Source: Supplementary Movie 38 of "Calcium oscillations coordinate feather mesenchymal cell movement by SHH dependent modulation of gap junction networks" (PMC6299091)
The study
The authors culture embryonic chicken dorsal skin and image calcium in feather buds, asking how ion channels, gap junctions and Sonic hedgehog (SHH) signalling relate to mesenchymal cell movement as buds elongate.

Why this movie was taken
It tests short-term treatment with SAG, a drug that activates SHH signalling, on the response of a bud to high-KCl solution, which depolarizes cells. The tissue carries a virus expressing the calcium sensor GCaMP6s (green, brighter when calcium rises) and mCherry (red, reference for expression level). Left panel: green and red merged. Right panel: apparently the GCaMP6s/mCherry ratio in pseudocolor, blue being low. The first frame is labelled SAG; the clock runs from 00:00 to 10:00, probably minutes:seconds. Solutions are exchanged slowly by bath perfusion, within about 2 min. Scale bar 50 µm. Embryo stage (probably H&H 34 or 35), SAG dose and the time of KCl application are not stated for this movie.

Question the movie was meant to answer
With SAG present, does calcium in the bud change during the recording, and if so when, where and how strongly?

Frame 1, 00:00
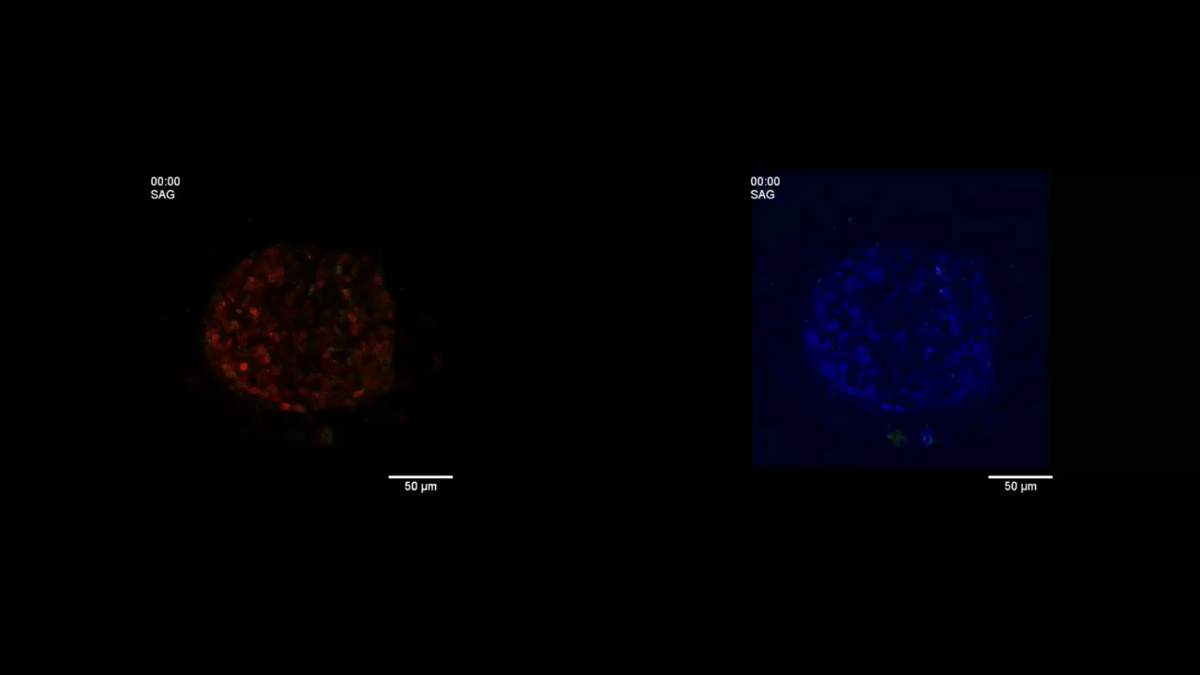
A feather bud is a core of mesenchymal cells wrapped in epithelium, and it lengthens partly because the mesenchyme moves and rearranges. Calcium can help control such movement. It can enter through channels in the plasma membrane, while gap junctions can let neighbouring cells share electrical and chemical signals. SAG activates Smoothened, switching on the SHH pathway without needing the ligand. High KCl then asks a specific question: if the cells are depolarized, do they have voltage-gated calcium channels able to let calcium in, and does brief SHH activation alter that response? In other excitable cells such channels open within milliseconds, so here the slow perfusion would probably set the timing.

For now the bud appears to be at rest. The densely mCherry-labelled body, about 150 by 130 µm, is probably the mesenchymal core. Sparse, much fainter mCherry cells ring it out to roughly 35 µm and are probably the epithelium. Across the core GCaMP6s is faint and the ratio is near the bottom of its scale almost everywhere, so SAG, at this moment, is not accompanied by bud-wide high calcium. A few small spots in the core and a couple of cells in the surrounding ring read slightly higher, perhaps from spontaneous activity or unhealthy cells. Dark gaps may simply be uninfected or out-of-focus cells, so they say nothing about calcium.

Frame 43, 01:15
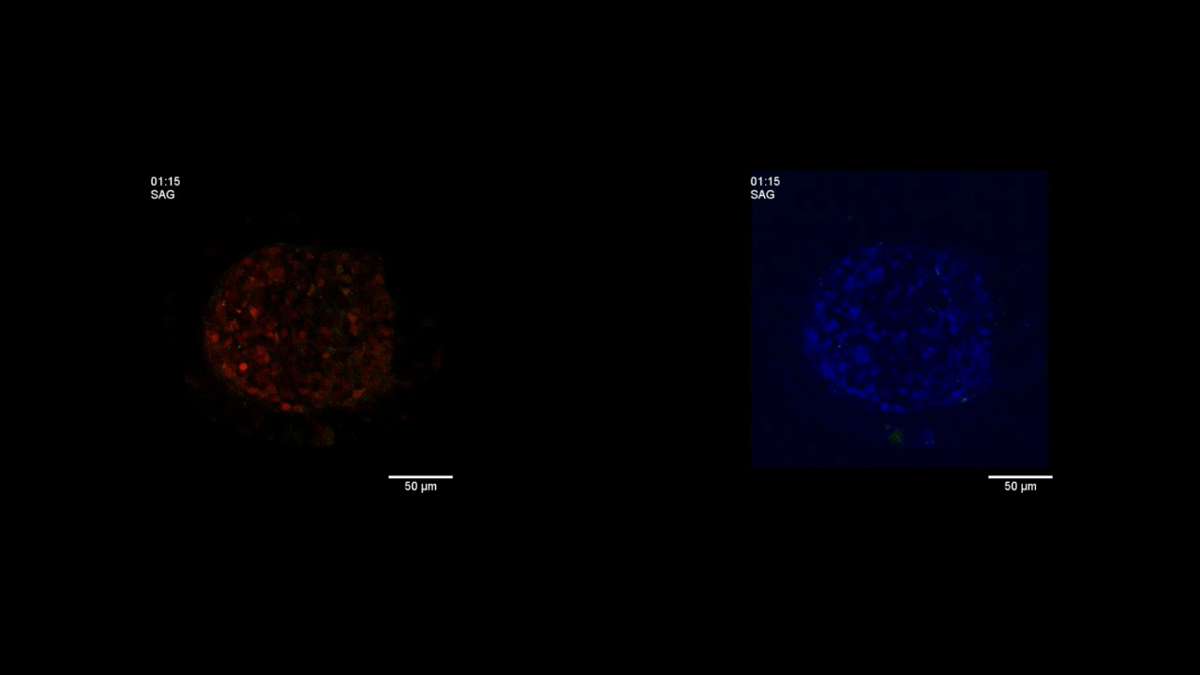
The bud's mesenchymal core stays at calcium rest for these 75 seconds, but two cells in the surrounding ring, probably epithelium, fire a brief calcium transient. About 27 µm beyond the rounded side, one cell-sized spot brightens strongly in GCaMP6s at 00:38; a second, some 13 µm away, joins by 00:41, and both have largely faded by 00:44–00:48. The delay of about one sampling interval fits a signal passing between neighbours, though a shared trigger would look the same. The nearby core does not answer.

Within the core the GCaMP6s/mCherry ratio stays low, with no wave, no synchronized rise and no region pulling ahead, so the cells are probably keeping calcium influx balanced by the pumps that remove it. In frog embryonic spinal cord, SHH can trigger calcium transients through store release and channel entry (PMC5794034), but nothing comparable appears across this core. The label still reads SAG only, so this stretch is the baseline and cannot show whether the cells would respond to depolarization.

The small spots in the core flicker and are mostly smaller than a cell, so ratio noise where sensor signal is weak seems likely for many of them. One ring cell below the lower margin stays modestly elevated throughout, which fits unusual sensor expression or a stressed cell better than a brief transient.

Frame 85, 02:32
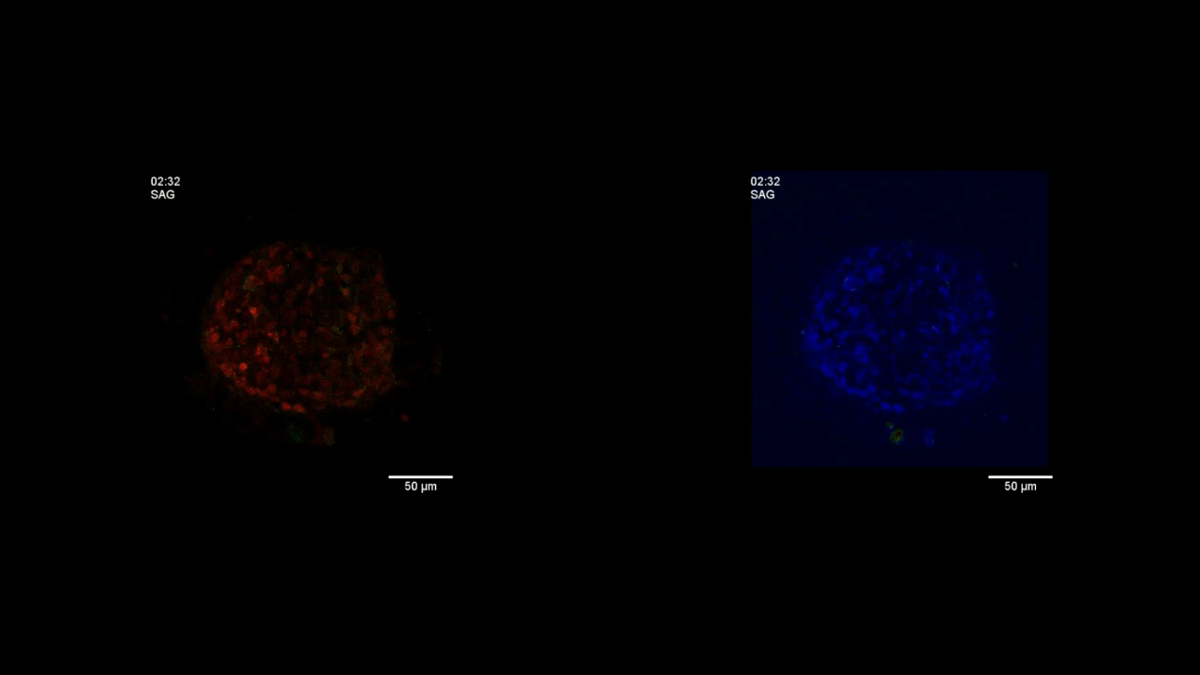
Most of the bud's mesenchymal core is still at calcium rest, but a few single cells are now firing on their own. At the core's lower margin, one roughly cell-sized patch brightened in GCaMP6s and in ratio from about 01:20 to 01:50, peaking near 01:40, while its mCherry stayed steady. Its size and persistence over half a minute suggest a calcium transient, so my noise explanation holds only for the pinpoint flickers.

By 02:32 another core cell, near the opposite margin, shows raised GCaMP6s with a higher ratio around its rim. A rim is plausible because GCaMP6s is usually kept out of the nucleus while mCherry fills it, but one frame cannot establish a transient. Neither signal visibly spread to neighbours, so any gap-junction coupling is not producing a wave here.

The ring cell below the lower margin has brightened further, but its mCherry rises in proportion, so it is more likely drifting into the imaged plane than gaining calcium. The label still reads SAG alone, so the bud's depolarization response remains untested.

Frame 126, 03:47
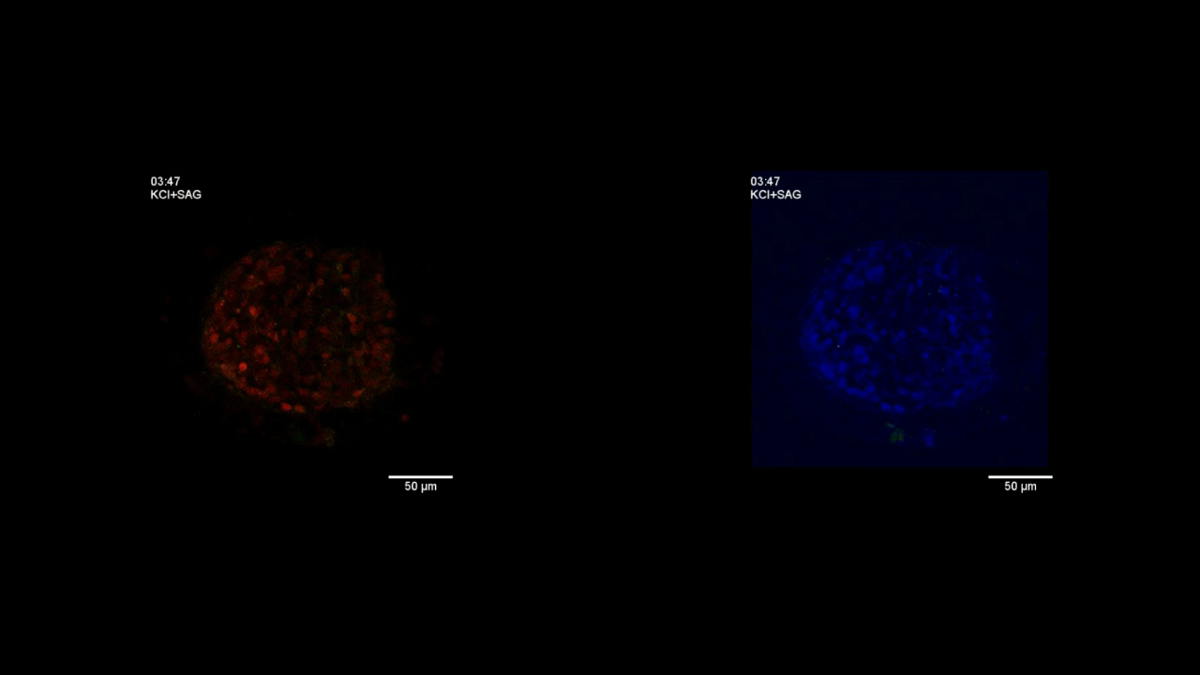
The bud has now been switched to KCl with SAG, with the label changing at about 03:00, yet its mesenchyme still shows no collective calcium response up to 50 seconds later. Slow exchange means many cells may not be fully depolarized yet, so it is too early to conclude that they lack working voltage-gated calcium channels.

Isolated cells remain active. The rimmed cell from 02:32 peaked near 02:41 and was mostly back at rest by 03:09, supporting a real transient that began under SAG alone. From about 03:10 GCaMP6s and the ratio rose together in a narrow strip about 20 µm long at the outer rim of the mesenchymal core on its rounded side, probably one or two cells. It was brightest at 03:20–03:22 and faded by about 03:30 without spreading inward. Because similar events preceded KCl, depolarization need not have caused it.

The ring cell below the lower margin has dimmed in GCaMP6s and mCherry alike, which again fits drift through the imaged plane.

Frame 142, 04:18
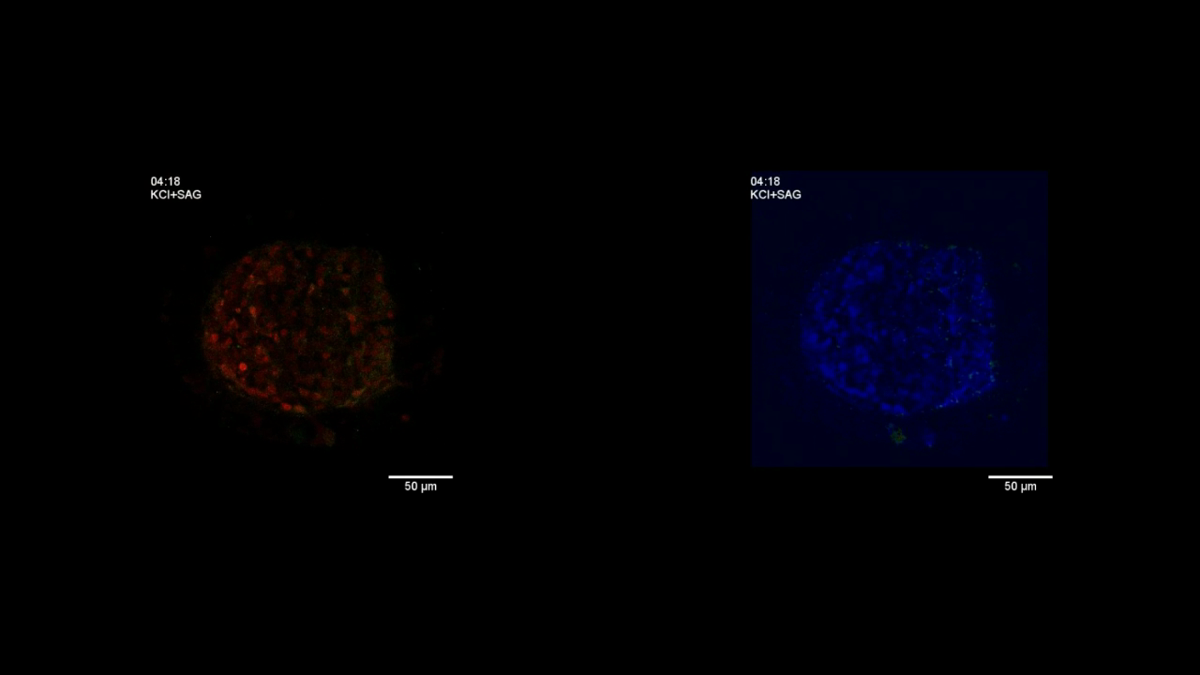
The bud has begun a collective calcium response to KCl, led by one side. From about 04:00, a minute after the label changed, GCaMP6s creeps up along the core's straighter edge, earliest where it meets the lower margin and about ten seconds later higher up. By 04:18 it stands about 70% above rest in the straight-side fifth, and small raised-ratio spots extend inward through roughly the nearest third, while the rounded side has barely moved. Many spots are smaller than a cell, so some are ratio noise where mCherry is dim. However, their steady increase in one region, matched by GCaMP6s itself, argues for more than flicker.

Depolarization could be opening voltage-gated calcium channels there. The edge may lead because KCl reaches it first, or because its cells have more channels or stronger coupling; the bud's orientation is not given, so I cannot link this side to SHH signalling.

Separately, one cell deeper inside brightened abruptly at 03:59 and decayed over about 15 seconds without recruiting neighbours, so it looks like another isolated transient.

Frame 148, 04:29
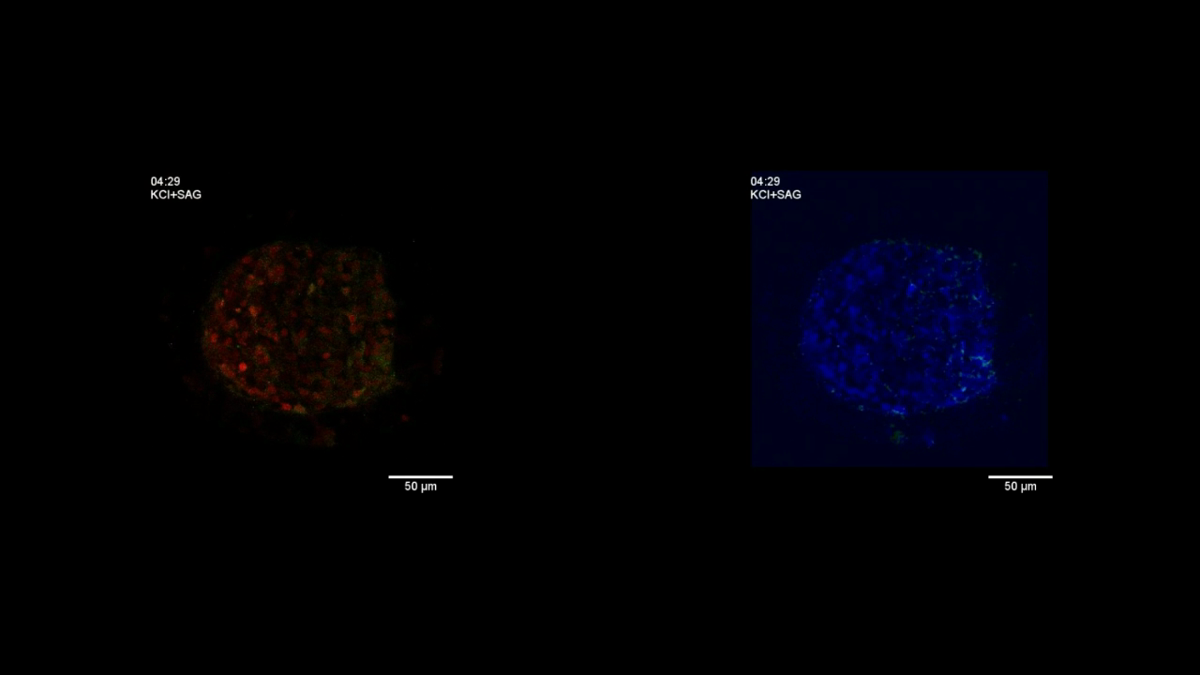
The collective calcium response to KCl is strengthening and is strongest where the core's straighter edge meets its lower margin. Between 04:18 and 04:29, scattered raised-ratio spots there multiply and join into strands one to two cells long, with GCaMP6s now about twice its resting level, so ratio noise explains less of this area. The strands probably mark calcium-loaded cytoplasm and cell processes around nuclei, where GCaMP6s is usually scarce.

The rest of the core is rising too, only less: GCaMP6s is up by about half in the inner part of the rounded half and by about a quarter at its outer edge, too little to show clearly in the ratio colours. The cells build up calcium in place, without a clear front crossing the bud. That fits graded depolarization, with more voltage-gated channels opening as KCl accumulates, better than a fast gap-junction wave, though coupling could still help neighbours depolarize together. Regional differences in excitability could make the response graded. The ratio is still low on its scale, so the response is modest so far.

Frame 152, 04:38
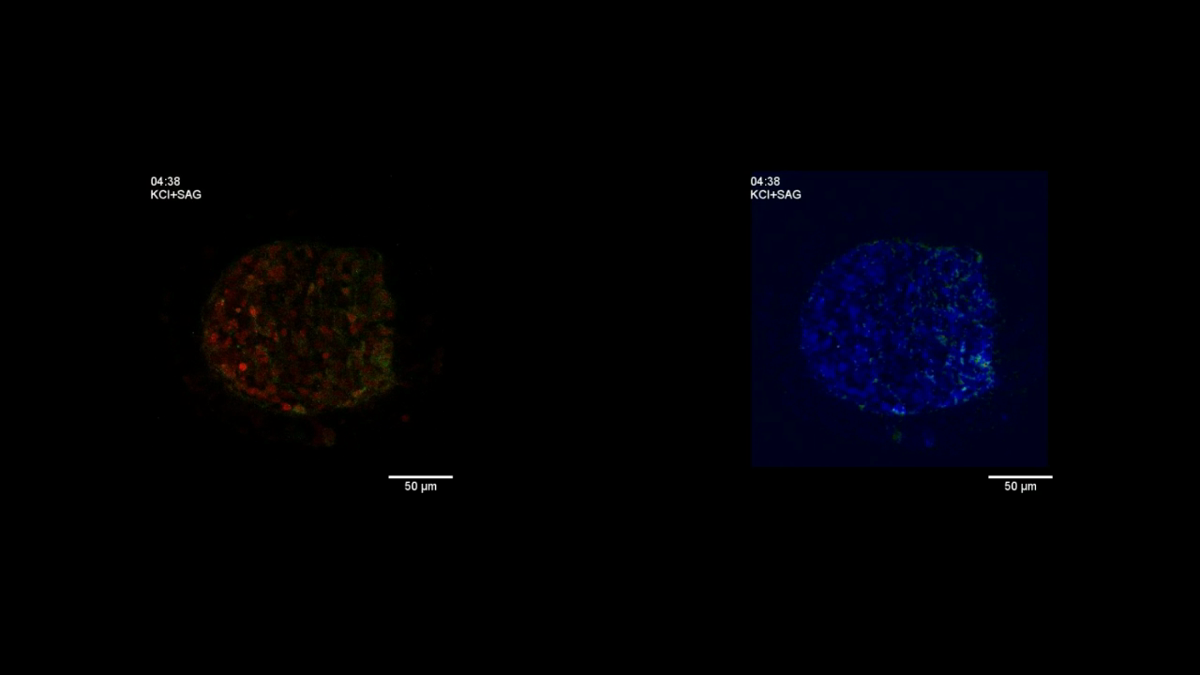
The bud's calcium response to KCl is now core-wide but strongly graded. Between 04:29 and 04:38, cells along the whole straight edge load, reaching about 2.7 times their resting GCaMP6s, and raised-ratio patches become visible inward to about the middle. Cells on the rounded side are rising as well, to roughly twice rest in their inner part and half as much again at the outer edge, though their ratio still looks low. The strongest cells, at the lower part of the straight edge, approach mid-scale and keep climbing.

The raised-ratio area seems to advance inward, but mainly because weaker responders cross the visible threshold later. Measured against each region's own eventual rise, the rounded side is no further behind than the straight side. So the cells probably share a nearly common depolarization and differ in how much calcium they admit or retain, rather than being reached one after another by a calcium wave or by inward-diffusing KCl. Coupling could help make the depolarization common. This recording alone cannot show what SAG contributes.

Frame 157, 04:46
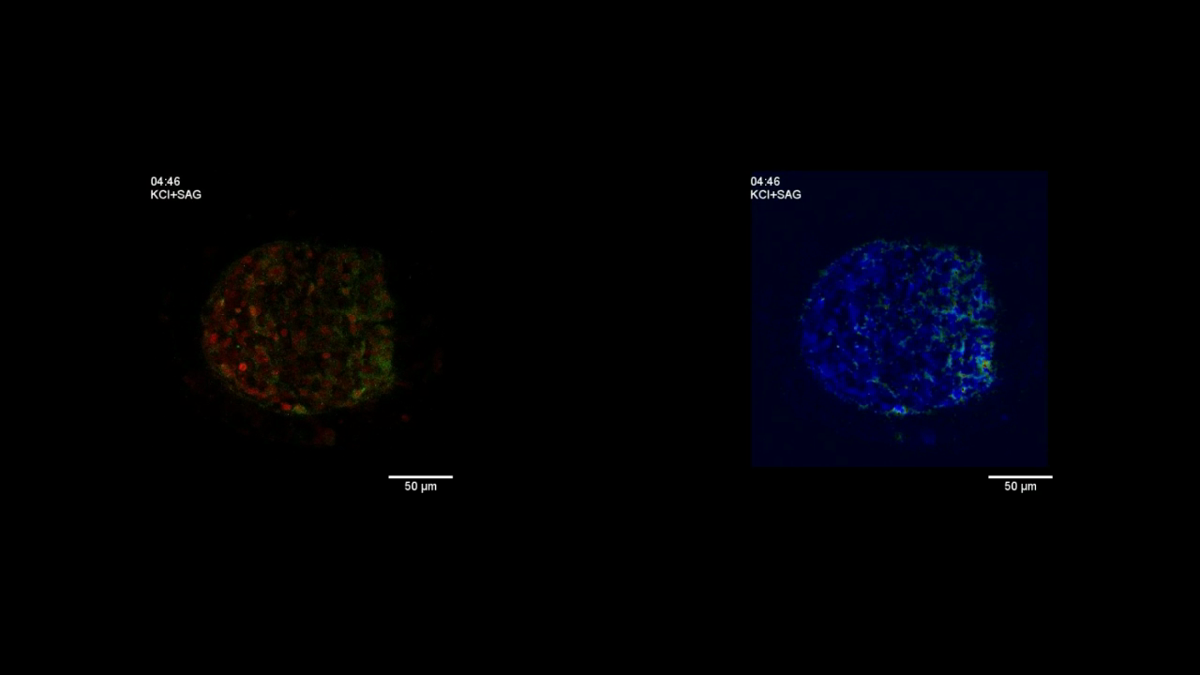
The bud's response to KCl deepens quickly across the whole core. Over these eight seconds, mesenchymal cells on the straight side load further with calcium, and their separate strands join into a network around low-ratio, nucleus-sized islands. GCaMP6s brightens there too, supporting a real cytoplasmic rise, and the leading cells low on the straight edge pass mid-scale in small spots.

Beyond the middle the rise is smaller but not later: there, too, cells are at or past half of their own eventual increase. It shows as patches because some cells gain more than others. A thin line about 25 µm long, probably an elongated cell or adjoining processes, fills in gradually near the lower margin, and a few short strands appear toward the rounded side. This argues against a simple inward front and suggests that cells differ in excitability, calcium removal or coupling. No region is recovering, which fits continuing calcium entry as KCl builds up, perhaps with release from internal stores; the sensor cannot separate these sources.

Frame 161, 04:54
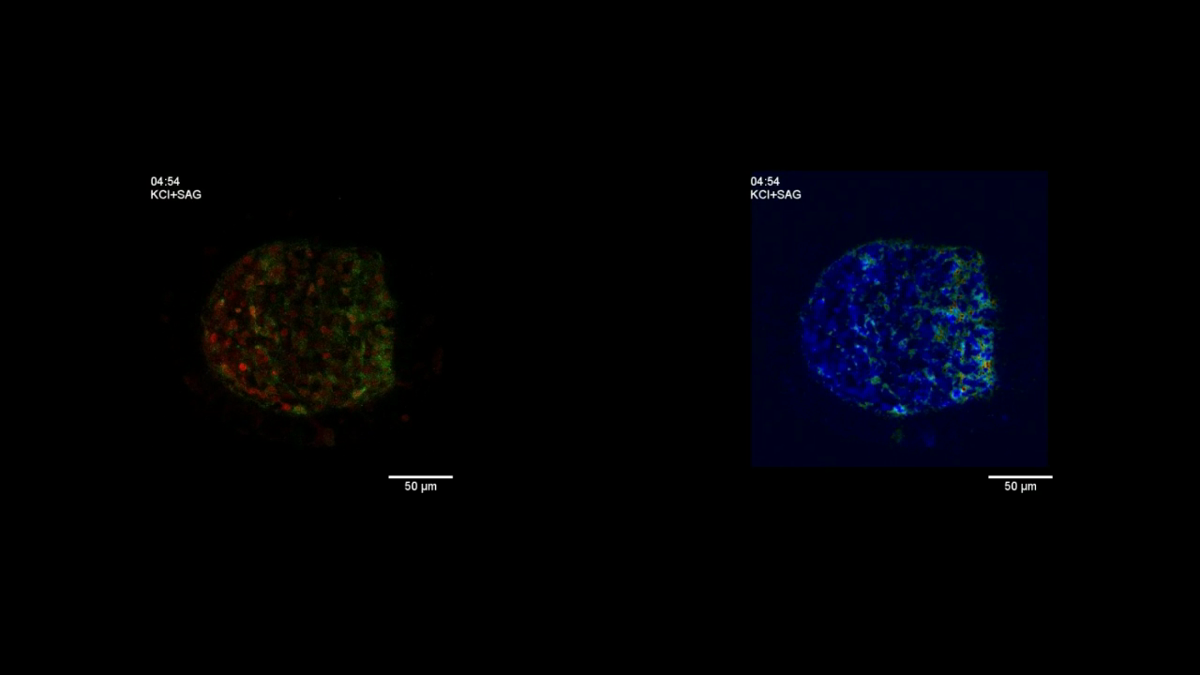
The bud's calcium response is still deepening on the straight side while the rounded side is nearing its own, lower ceiling. Mesenchymal cells along the straight side keep loading, with GCaMP6s brightening and mid-to-high ratio spots now running nearly its full length, although they have covered only about half of their eventual rise. The tiniest peaks may be exaggerated where mCherry is dim, but the network around them rises too. In other cells, L-type calcium channels inactivate slowly under steady depolarization, so they could sustain such a climb, though store release could add to it.

At the outer rounded side GCaMP6s is about twice its resting level and slowing. Past the middle, short strands thicken, and a cluster one or two cells wide near the upper margin rises steadily from 04:49, with quieter cells between it and the straight side. Because distant regions climbed together, local differences in excitability or calcium removal explain this better than KCl arriving at different times. The line near the lower margin now resolves into a cell-sized patch and a separate short segment, so it is probably at least two neighbouring cells rather than one elongated cell. No broad recovery has begun.

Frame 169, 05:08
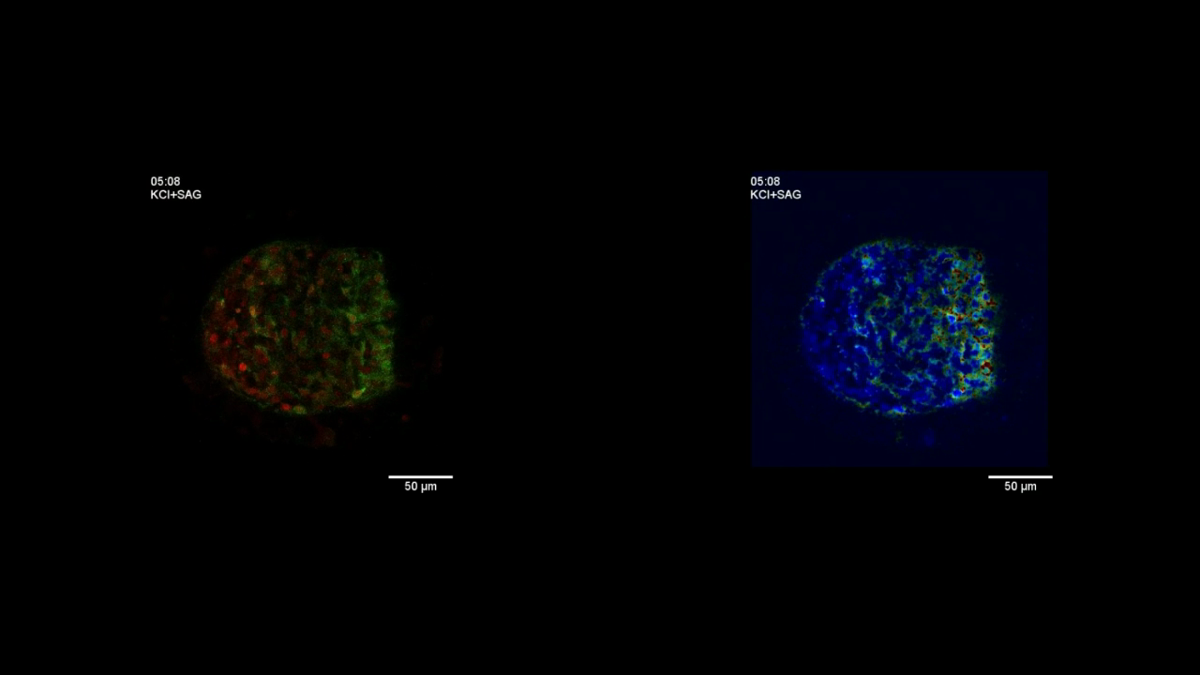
Calcium entry still outpaces removal in most of the core, and clearly raised ratios now cover roughly two-thirds of its cross-section. Along the straight side, mesenchymal cells climb steadily from 04:54 to 05:08: GCaMP6s brightens, and small spots reaching the upper ratio scale multiply along its whole length. The low, nucleus-sized islands inside this network need not mean low nuclear calcium, since GCaMP6s is normally scarce there. Through the middle, cells fill in strand by strand and increasingly join the straight-side network. The cluster near the upper margin stays raised but has not clearly recruited its surroundings, so it looks like a locally responsive group rather than the source of a wave.

The outermost rounded-side cells have already stopped gaining calcium. They roughly doubled their GCaMP6s/mCherry ratio by about 05:00 and then levelled off, low on the scale. They carry plenty of sensor, as mCherry shows, and they rose no later than the rest, so late KCl is an unlikely reason for their small response. Fewer or faster-inactivating calcium channels, or stronger removal, fit better. The faint cells of the surrounding ring, probably epithelium, show no general rise.

